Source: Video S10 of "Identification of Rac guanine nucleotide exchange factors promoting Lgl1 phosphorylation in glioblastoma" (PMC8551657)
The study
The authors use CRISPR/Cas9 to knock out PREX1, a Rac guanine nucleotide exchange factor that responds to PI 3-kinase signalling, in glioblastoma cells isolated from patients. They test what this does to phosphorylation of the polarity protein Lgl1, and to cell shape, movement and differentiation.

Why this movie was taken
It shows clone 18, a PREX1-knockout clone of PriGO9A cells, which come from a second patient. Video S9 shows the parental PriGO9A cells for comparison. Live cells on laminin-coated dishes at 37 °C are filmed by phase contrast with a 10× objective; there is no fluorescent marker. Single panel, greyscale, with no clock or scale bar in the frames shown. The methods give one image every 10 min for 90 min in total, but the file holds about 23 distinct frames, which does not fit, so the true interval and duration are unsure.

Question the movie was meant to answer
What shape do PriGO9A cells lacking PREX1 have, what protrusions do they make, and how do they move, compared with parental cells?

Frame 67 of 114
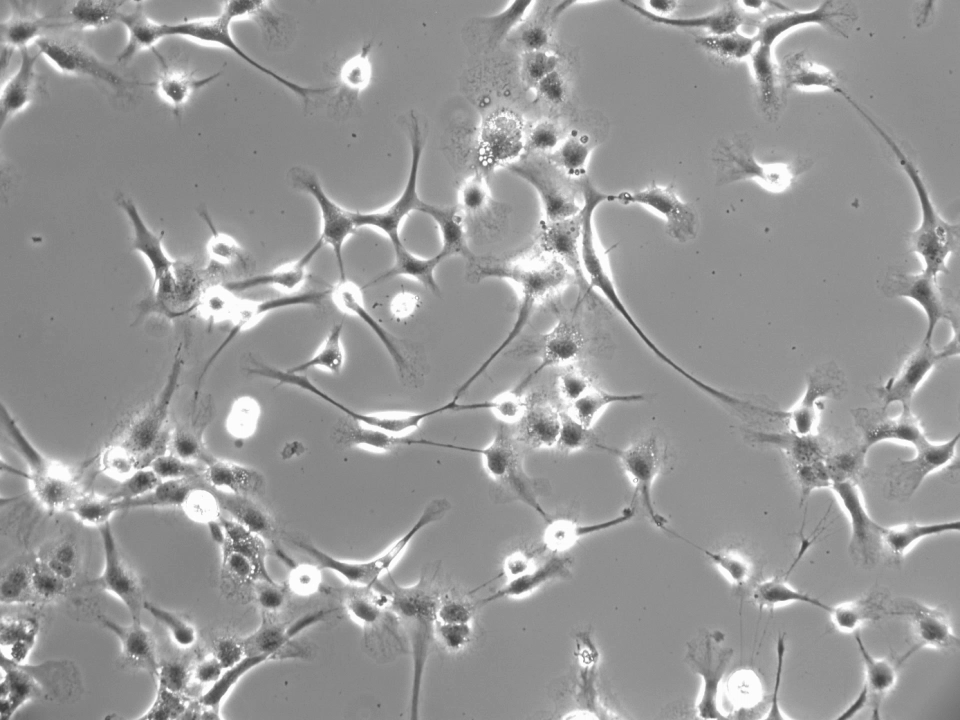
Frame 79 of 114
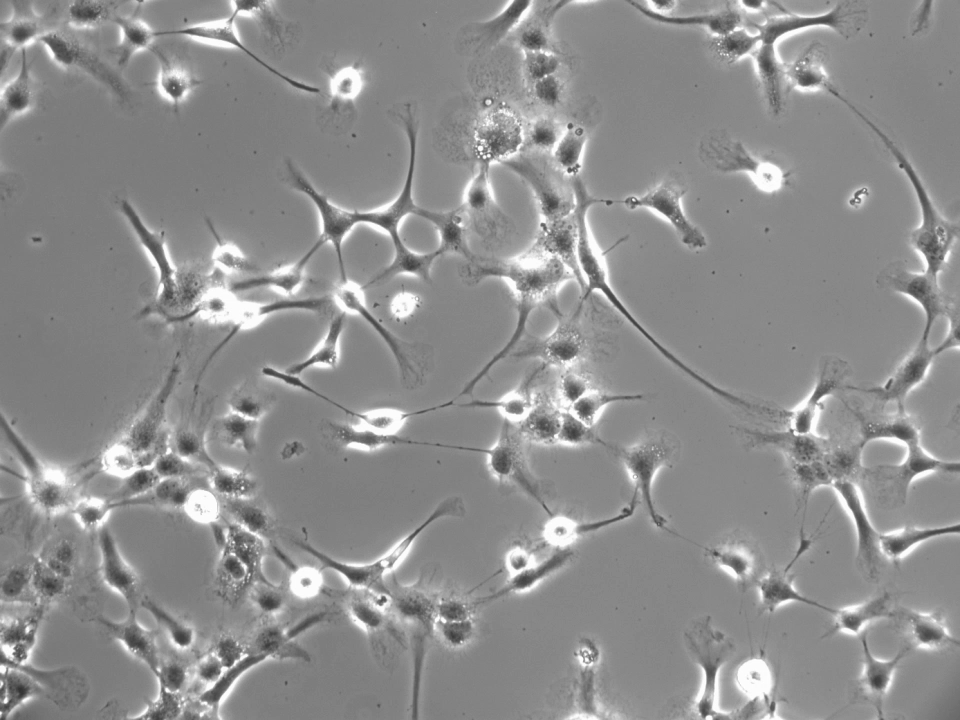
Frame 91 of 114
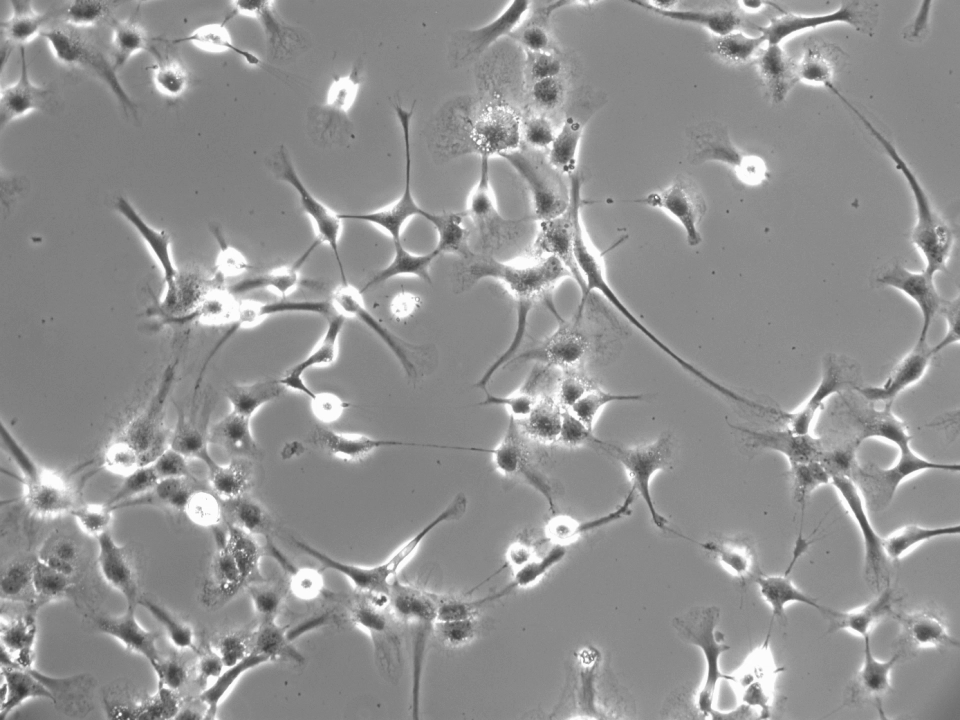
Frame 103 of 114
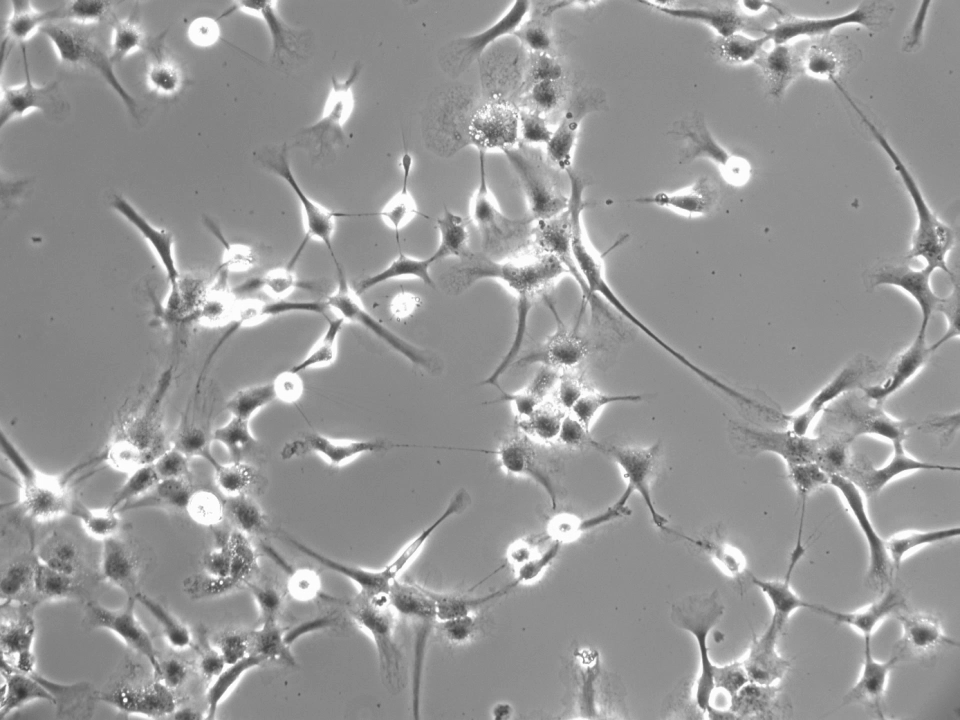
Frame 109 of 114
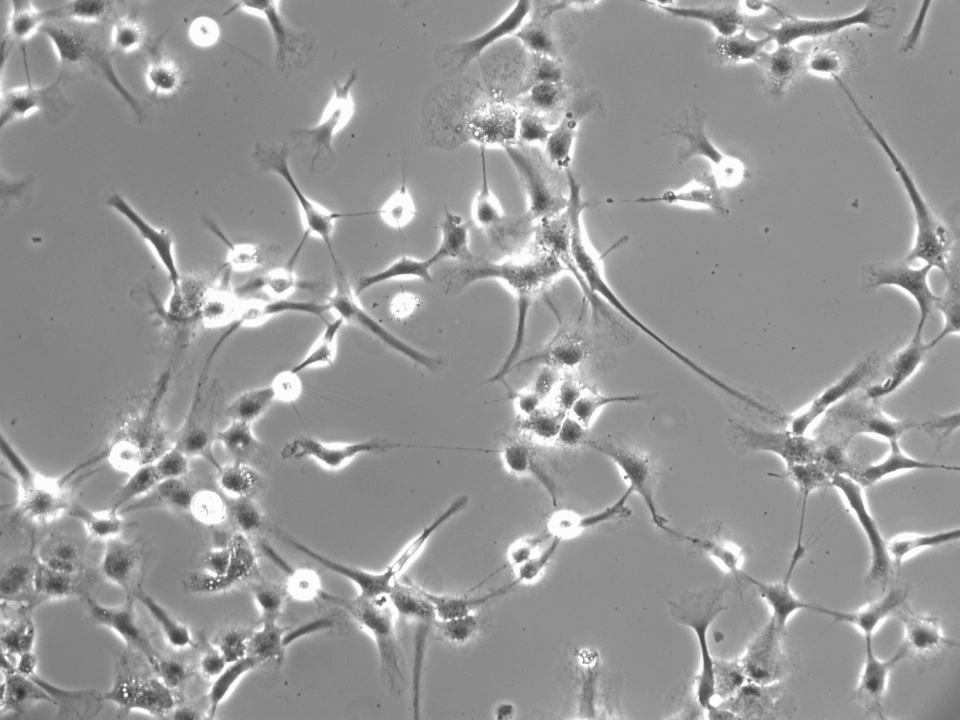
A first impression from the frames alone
Cell body jumps along its own process while rounding, resembling mitotic somal translocation. Seen: the strand cell's terminal fan becomes a blunt dark club by 75. Its body thickens and loses the strand on the opposite side, is a sphere by 87, sits closer to the club by 91, and has absorbed the process by 99. It then stays put as a sphere to 109. Known: outer radial glia translocate the soma along a process just before cytokinesis, driven by Rho kinase and myosin II, and a similar behaviour has been reported in glioblastoma cells. Inference: this may be a pre-mitotic jump rather than simple recoil after a broken link. The nearby cell that divided stayed round for about nine images before cleaving, whereas this one is followed for only about four after rounding, so the lack of cleavage does not count against mitosis.

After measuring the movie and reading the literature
Rounding tumour cell reels itself to a neighbour
One stretched glioblastoma cell balled up and was drawn about three cell widths along its own arm to where the arm was held by neighbours; it was not seen to divide, but one similar cell in a sister movie moved a shorter way and then did.

What is missing comes first: this cell is never seen to divide, there is no chromosome marker, and no force was tested.

What is seen. One long PREX1-null glioblastoma cell bridges two clusters. Its left fan collapses to a dark club by image 13 (frame 73), and its body shortens at image 14. By image 15 it is a sphere, its right arm has snapped, and the club lies against two neighbours. The club then stays still while the sphere travels to it, arriving at image 17, and it remains round to the end. The soma covers about 98 px, or 3.2 sphere diameters, in steps of 23, 36 and 39 px, then stops. Drift is negligible. The first reader's description holds.

Is it mitotic? Probably. The sphere resembles a nearby cell that rounded and divided. In a sister movie, mmc11, one sphere moves to a still club on a neighbour and then splits in two. But of five rounding cells with a known outcome, three divided and two did not: one in mmc11 stayed round, and one parental cell in mmc9 jumped and respread. A similar grey centre is also present in a cell that stays round for the whole film.

Why does it move? Rounding starts before the arm snaps and the steps grow, which suggests active shortening of the remaining arm. Against this, steps in mmc11 shrink from 9.8 to 2.6 px, as recoil would. In two of two cells with a held tip the soma went to the tip. In three of three with a free tip, the tip came to the soma, which itself moved about 9-18 px. One further rounding cell in mmc12 moved about 26 px without a visible long held arm, so the rule is not exclusive. Ordinary mitotic retraction with one end held is the simplest account; a radial-glia-like programme is possible but not needed.

Context. Figure 8, the one figure of this experiment, and the passages read do not report the event. By shape and distance it fits the definition of mitotic somal translocation in outer radial glia (PMC7467727), and long cultured cells are known to retract at mitosis (PMC7619237). I recall, but could not open, a report of it in glioblastoma.

Limits. There are two events and no scored parental rate, so nothing can be said about PREX1. Scale and interval are uncertain about twofold. Longer filming with a histone reporter, scoring of tip anchorage, and cutting the arm would settle it.

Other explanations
1. Elastic recoil after the right process broke. For: large steps follow the break; mmc11 steps decelerate. Against: rounding precedes the break; main-movie steps grow over three images. As main cause 0.25.

2. Interphase jump with transient rounding. For: 1 parental cell in mmc9 did this and respread. Against: that cell rounded less evenly and respread within 3-4 images; this one is a sphere for five. 0.12.

3. Death, detachment or non-dividing rounding. For: at least 2 cells stayed round without dividing (main at (304,571), mmc11 at (437,590)). Against: sharp clean edge, still anchored, no blebs. 0.1.

4. Dragged by neighbours. The club is touched by two neighbours but is still while the soma moves. 0.05.

5. PREX1 loss. Not testable: 2 events, no parental denominator.

Rivals 1 and 4 concern the force, 2 and 3 the cell state, so the numbers do not sum to one.

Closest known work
Nearest opened: PMC7467727. Human outer radial glia, also dissociated in dishes, jump and divide; the paper gives the working definition and cites Rho-ROCK and myosin II. Same: soma runs along a process while rounding. Differs: normal fetal progenitors, cytokinesis scored, drugs used. Left as new: 2 glioblastoma cells, one seen to divide, in which the tip is held on a neighbour.

PMC6710321 (opened): review of mitotic somal translocation, myosin II and ROCK.

PMC7619237 (opened): elongated cultured cells retract more when they round. Same: process withdrawal at mitosis. Differs: endothelial, no soma transport to a fixed tip in the passages read.

PMC7614879, PMC7521479, PMC11790904: abstracts only.

From memory, not opened: a 2020 Bhaduri paper on oRG-like glioblastoma cells with mitotic somal translocation. Six searches did not reach it. If the recollection is right, the behaviour itself is already known in glioblastoma.

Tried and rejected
- Drift and splicing excluded.
- First crops of persistent round cells used wrong coordinates, redone.
- Automated sphere tracks split and duplicated; used only to find events.
- Grey centre as proof of mitosis rejected: a non-dividing round cell has it too.
- Accelerating steps as a general argument against recoil dropped: the mmc11 cell decelerates.
- My earlier figure of about 10 px soma travel in A was too low; about 18 px from image 14. Segmentation before full rounding catches only part of the cell, so early positions are approximate.
- mmc11 travel restated: 24 px from image 18 to 22, about 40 px from image 17, when the sphere is cut by the frame edge.
- mmc1 cell whose link to a rounded partner breaks: soma nearly still, not a repeat.
- PREX1 effect and speed in um/h: not testable.

